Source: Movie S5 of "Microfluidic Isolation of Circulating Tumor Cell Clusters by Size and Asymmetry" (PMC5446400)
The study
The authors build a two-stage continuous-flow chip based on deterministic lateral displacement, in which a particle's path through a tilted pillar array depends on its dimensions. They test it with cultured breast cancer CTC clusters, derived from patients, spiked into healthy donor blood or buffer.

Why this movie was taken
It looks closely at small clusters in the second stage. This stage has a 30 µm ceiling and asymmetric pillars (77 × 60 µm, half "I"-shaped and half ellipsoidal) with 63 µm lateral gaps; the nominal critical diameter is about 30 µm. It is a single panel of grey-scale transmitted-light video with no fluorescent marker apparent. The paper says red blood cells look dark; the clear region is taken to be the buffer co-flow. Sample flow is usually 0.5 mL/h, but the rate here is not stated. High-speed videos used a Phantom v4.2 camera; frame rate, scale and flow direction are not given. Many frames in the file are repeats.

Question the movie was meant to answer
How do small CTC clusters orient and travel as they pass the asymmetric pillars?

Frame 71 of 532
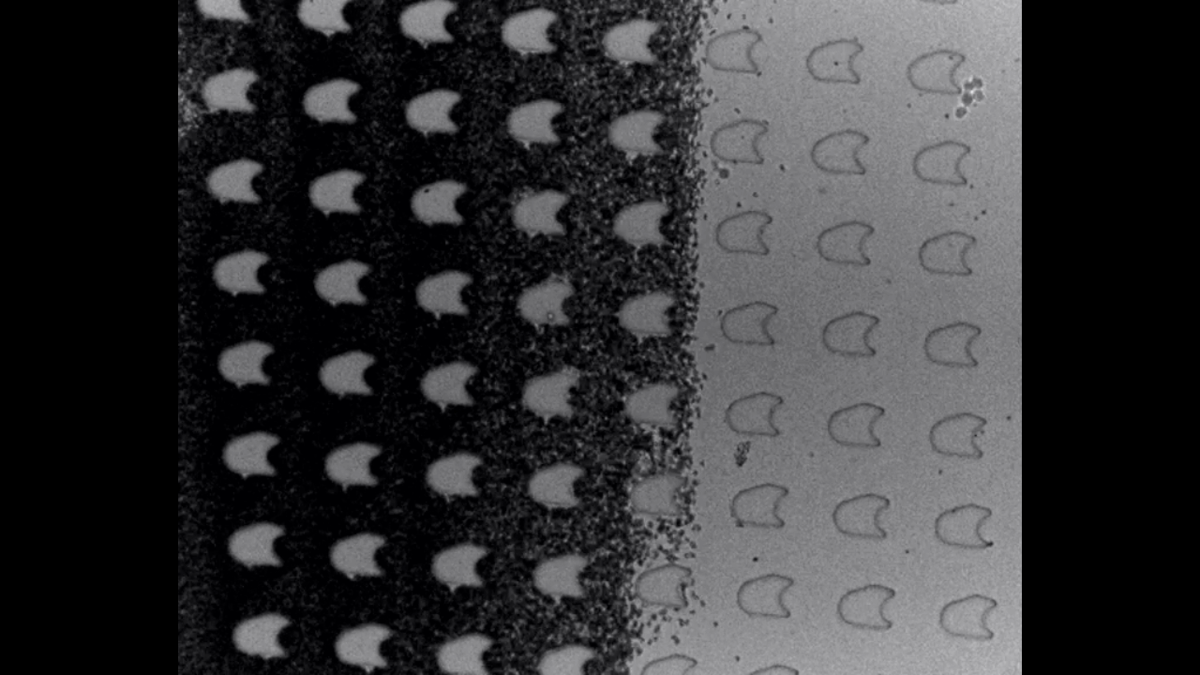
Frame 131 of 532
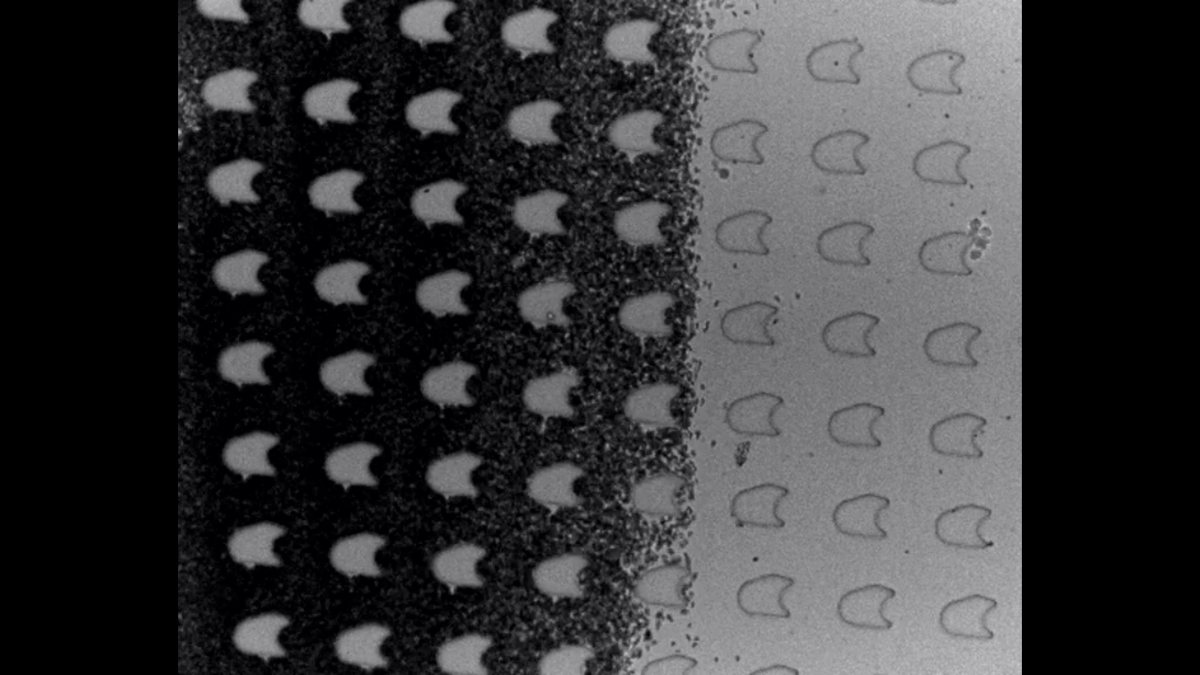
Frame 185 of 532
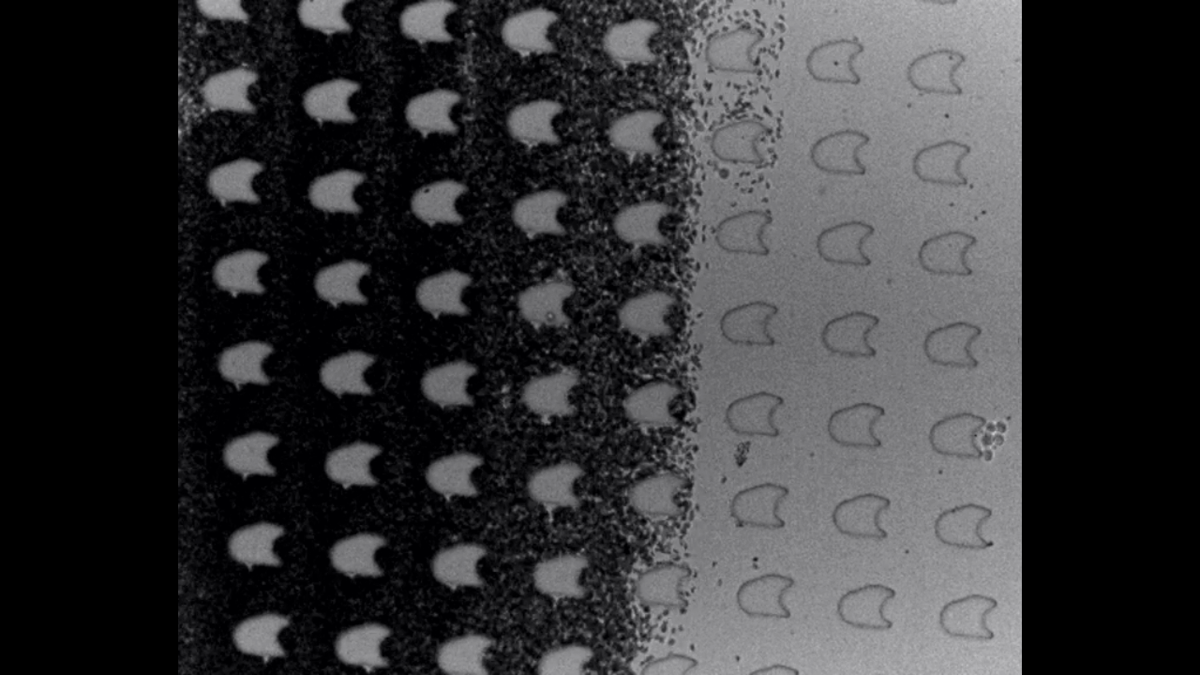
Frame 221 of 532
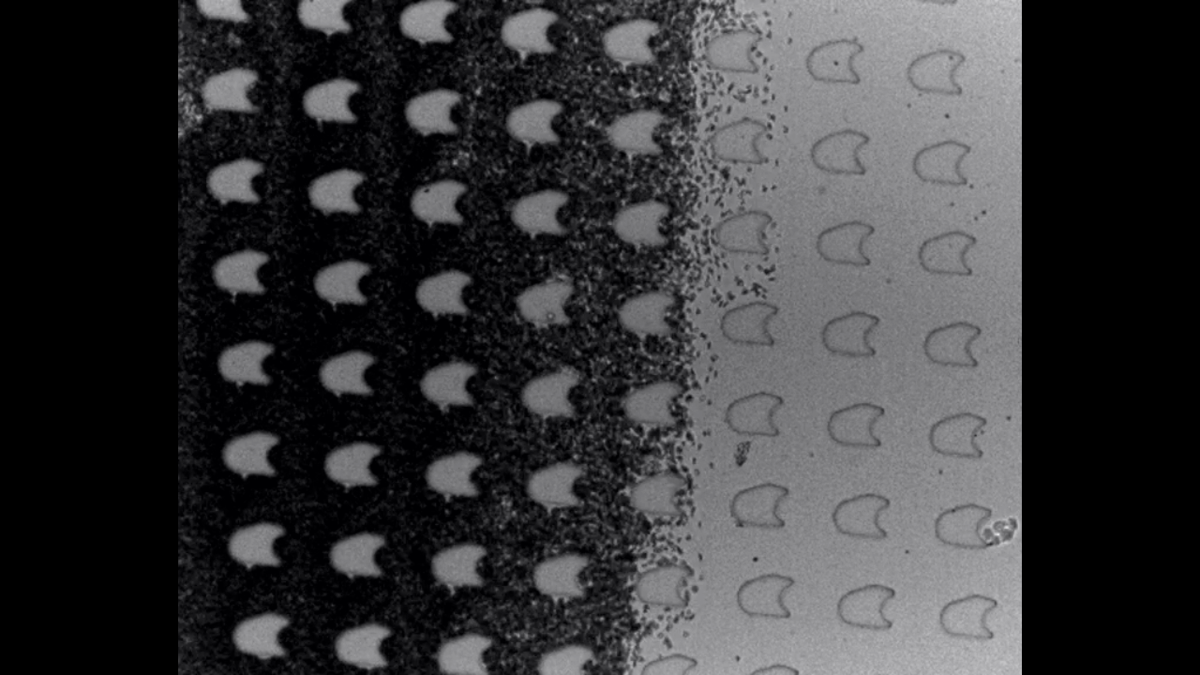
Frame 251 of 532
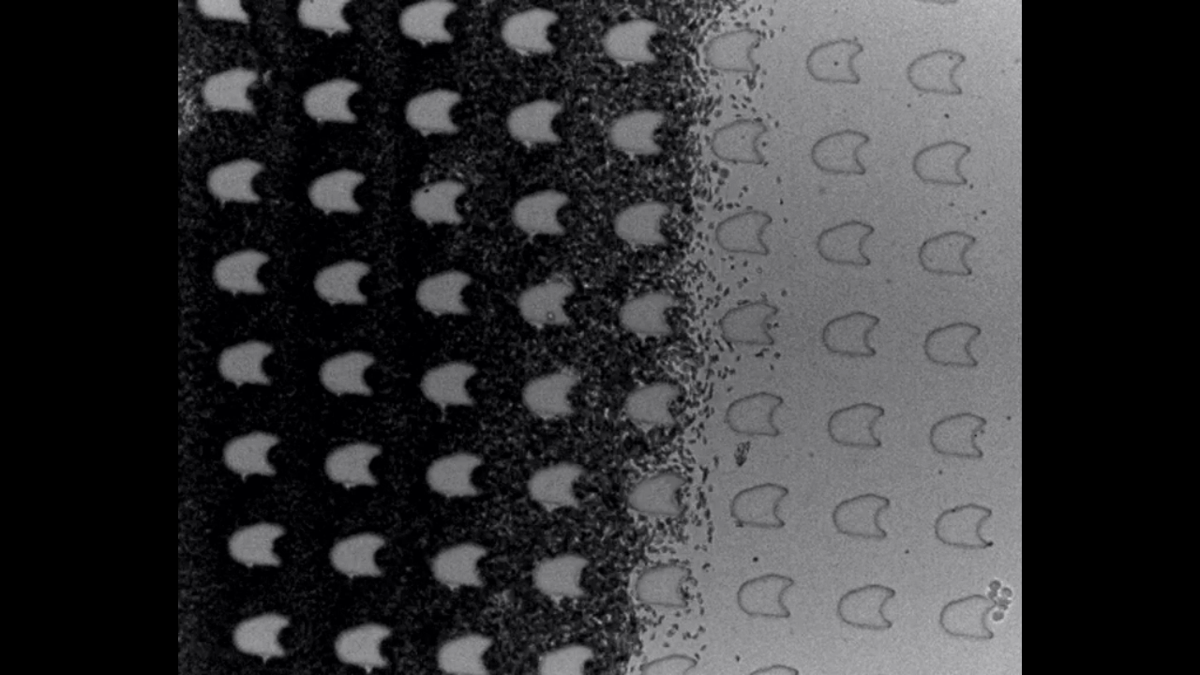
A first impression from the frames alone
Clusters seem to phase-lock their tumbling to the pillars, the second only after a delay. Seen: the first cluster makes about a half-turn per pillar over repeated pillars. The second manages about a half-turn in its first two pillar spacings, then approaches one per pillar. Established: torque on an elongated body depends on orientation. Inference: periodic pillars may entrain rotation, so a cluster is drawn into a phase where it reaches each corner oblique and effectively wide. Locking would make bumping robust to size and initial orientation. Two clusters and a handful of pillars cannot separate locking from coincident rotation rates.

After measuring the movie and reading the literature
Two tumor clusters roll past pillars; locking unproven
Of three tumor-cell clusters measured beside notched pillars, one rolled about half a turn per pillar throughout, one did so on average only after a slow, shape-changing start, and one did not, so it is not shown that pillars hold clusters in step.

Locking to the pillars is not shown. The test it needs, many clusters entering at random angles, cannot be run here, no movie varies notched-pillar spacing, and the one further cluster I could measure counts against it. What is seen is rolling: clusters turn clockwise as they are bumped down a column of notched pillars, in three of three measured.

Most file frames are repeats, leaving about 36 distinct images of each cluster in this movie. I tracked both, fitted their long axes and checked the turning by rotating each image onto the next.

The reader's description holds. The first cluster turns 1193 degrees over 6.3 pillar spacings, with corner-to-corner turns of 168 to 211. The second turns 151 degrees in two spacings, then 721 in the next four, with an overshoot of 253 on the way. Across these two and the Movie S2 cluster, 8 of 14 turns lie within 20 degrees of a half-turn.

One detail needs correcting. The first cluster is oblique while approaching, but at seven of seven upstream corners its axis lies within 19 degrees of the column direction. It is not wide there.

In favour of locking, only 3.7% of simulated free rotors match the first cluster's steady corner angle, though I chose that phase after looking. Against it, the first cluster averages 188 degrees, more than 180. The second turned 121 degrees from a corner angle of 18 but 173 from 10, and the first turned 211 from 19. The two clusters are best aligned at different phases, and the S2 cluster turned 48, 161 and 130 degrees.

The second cluster becomes more compact as its rotation quickens. Rearrangement or tilt may explain the slow start. However, it later lengthens again while still turning about a half-turn, so shape cannot be the whole cause. Its sideways position changed little.

The simplest account, inferred and untested, is rolling in shear along the pillar edge, by an amount set by geometry and shape. The one cluster at cylinders, in Movie S3, mostly rocks: 902 degrees of motion, about 97 net. Movie S6 could not be measured.

The paper reports pillar-induced rotation and a continuum of alignments, and Fig S2 shows poses; I found no turn per pillar. I-shaped pillars are known to rotate red cells, and red-cell paths have been tied to rotation in a periodic array. The new part is a small measurement in two clusters.

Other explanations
1) True phase locking, about 17%. For: A's 7 of 7 corner angles fall in a 35 deg band (doubled-angle R 0.91); 3.7% of simulated free rotors match, but the phase was picked after looking. B's last three corner angles (4, 10, 17) lie near A's at that phase. Against: S2 (0 of 1), many-valued return comparison, A's excess over 180, and different best-aligned phases (A near -0.3; B after pitch 2 at 0.0-0.2).
2) For B's delay only: rearrangement or out-of-plane tilt of a loose cluster, about 60%, compatible with the main explanation. For: mask area falls from 2362 to about 1520 px and it looks more compact as rotation quickens. Against: one cluster; area may reflect focus; B later opens again (74 -> 50 -> 69 px long by frame 494) while still turning near a half-turn, which weakens shape as the whole cause.
3) For B's delay only: a different sideways position, about 10%. Against: centroid about 38-41 px from the pillar centre line throughout (inference).
4) Measurement artefact, about 5%. Against: distinct images only, steps mostly under 80 deg, ellipse and registration totals agree within 25 deg. For: A frames 226-238 register poorly (0.71-0.78), and several B steps score 0.58-0.69.

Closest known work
Nearest: PMC5446400 (source, passages and figures opened): same clusters and the claim that pillars rotate them. Left as new: only the turn per pillar, the corner angle, and B's delayed start, in 2 clusters.
PMC5052630 (opened passages): red-cell paths in DLD arrays explained by interplay of flow-rotation with periodic geometry, a 'mismatch' giving several states after a lane-swap. Closest idea; differs in deformable red cells and zigzag pattern rather than corner angle.
PMC9611947 (review, opened passages): cites Zeming et al. that I-shaped pillars' protrusions and groove rotate disc-shaped cells and improve separation. Same mechanism, red cells; no locking in passages read. The Zeming paper itself was not opened.
PMC12113680 (opened passages): inverse-L pillars, rotation, deformation and flipping of red cells; no locking in passages read.
PMC6630740 (opened passages): red-cell DLD simulation; no locking in passages read.
Searches for locking or entrainment gave no direct match.

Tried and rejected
Brightest-difference tracking jumped to red cells; replaced by predicted-position tracking. S6 not measured after strips showed a loose cluster merging with blood. Frozen-frame and threshold artefacts tested and rejected. Locking tested by strobed corner angle, return comparison, random-rate null and S2; not established. Results against a shared lock: A's concentration R is 0.25-0.63 at seven of ten phases and high only at -0.4 to -0.2; B after pitch 2 peaks at 0.0 to 0.2 (R 0.85-0.86, n = 4) and is only about 0.6 where A is tight.

